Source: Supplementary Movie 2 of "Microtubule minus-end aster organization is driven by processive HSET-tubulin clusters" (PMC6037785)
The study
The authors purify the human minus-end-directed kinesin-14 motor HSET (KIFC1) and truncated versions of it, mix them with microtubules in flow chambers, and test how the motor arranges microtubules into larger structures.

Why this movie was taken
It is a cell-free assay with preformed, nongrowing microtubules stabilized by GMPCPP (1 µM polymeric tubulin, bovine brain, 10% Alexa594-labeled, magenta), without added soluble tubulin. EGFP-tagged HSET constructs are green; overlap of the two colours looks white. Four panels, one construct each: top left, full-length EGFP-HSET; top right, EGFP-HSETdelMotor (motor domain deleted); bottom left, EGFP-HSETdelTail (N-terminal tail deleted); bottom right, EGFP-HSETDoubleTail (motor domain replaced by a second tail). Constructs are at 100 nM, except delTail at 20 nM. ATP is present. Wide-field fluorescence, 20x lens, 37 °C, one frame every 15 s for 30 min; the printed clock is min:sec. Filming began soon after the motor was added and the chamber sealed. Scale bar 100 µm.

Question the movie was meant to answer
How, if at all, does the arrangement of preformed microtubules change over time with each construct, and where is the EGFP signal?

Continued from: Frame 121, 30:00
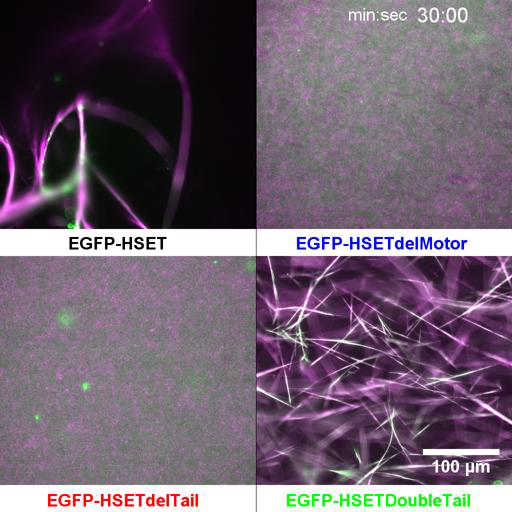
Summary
HSET's motors drive movement toward microtubule minus ends while its tails hold a second microtubule, so many dimers together can slide and bundle filaments. Because GMPCPP microtubules do not grow, the changes here come from rearrangement. At 00:00, full-length HSET had already gathered microtubules into an EGFP-rich network. Until about 07:00 the whole network contracted: separated knots and outer foci converged, and fine bundles zipped into cables. By 08:15 the core had stopped shortening, while the arms kept moving and bundles kept merging; by 10:15 a thin strand bridging the upper bundles had apparently parted, and its tip then retracted. By 14:00 the core was stretching, and by 22:15 a few thick, joined cables remained. After that the right-hand knot and lower bundle moved down together until the knot left the cropped field, and the cable above it lengthened and later bowed, probably by slipping of crosslinked overlaps, though flow or tilt could contribute. A fuller view of the same field (Supplementary Movie 6) shows the knot still attached to its bundles at 30:00. DoubleTail had formed straight bundles by 00:00; they drifted together by about 35 µm in the first 7 min and settled into focus, then kept nearly all their crossings, with one bundle swinging slowly into line with a neighbour. DelMotor and delTail microtubules stayed a dispersed haze for 30 min.

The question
Full-length HSET turns preformed microtubules into a contracting network that coarsens into thick, connected cables, but it does not organize them into separate radial asters. Adding 20 µM soluble tubulin does produce asters with EGFP at their centres (Supplementary Movie 6), so sliding and crosslinking by HSET alone are not enough to focus this polymer here. HSET's EGFP is strongest in knots and the core and weak on many outer bundles. DoubleTail makes nearly static bundles with EGFP along them and some brighter clusters. DelMotor and delTail make no visible bundles; their EGFP is diffuse apart from drifting aggregates, so bound and free protein cannot be separated. The movie answers clearly for arrangement (00:00, 05:45, 14:00, 30:00) but only partly for EGFP location. It misses initial assembly, shows one field each, and leaves polarity unseen, so minus-end gathering at knots is only inferred. DelTail's fivefold lower dose limits that comparison.

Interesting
First, contraction and aster formation come apart. HSET pulls the network together yet leaves cables, whereas in other work with dynamic microtubules it forms asters or contracting networks depending on conditions (PMC6198040). A single HSET dimer is nonprocessive, and oligomerization, including through soluble tubulin, makes it processive (PMC13265731); without that, motors may slide overlaps but leave minus ends too soon to focus them. The missing asters are clear, the cause is inferred. Following single motors and polarity-marked microtubules with and without tubulin would test it.

Second, HSET stays unevenly distributed and cables yield. At 22:15 the right-hand knot has more than twice the EGFP, relative to microtubule signal, of the long cable above it, and from then on that cable lengthens while bundles elsewhere merge. Motors may gather in knots or exchange slowly after uneven mixing, and sparsely crosslinked overlaps may slip under load, letting the network flow like a viscous material. I am moderately sure of the stretching, less of slippage. Photobleaching a knot would test exchange, bleached marks on a cable would show sliding, tracer beads would test for flow, and depth stacks would test for tilt.

Third, delMotor does not bundle but DoubleTail does at the same concentration. If delMotor still dimerizes, its paired tails may bind the same microtubule, so crosslinking would need binding sites at both ends; weaker binding could also explain it. The contrast is clear, the geometry a guess. Measuring dimerization and microtubule affinity, then titrating delMotor, would test this.

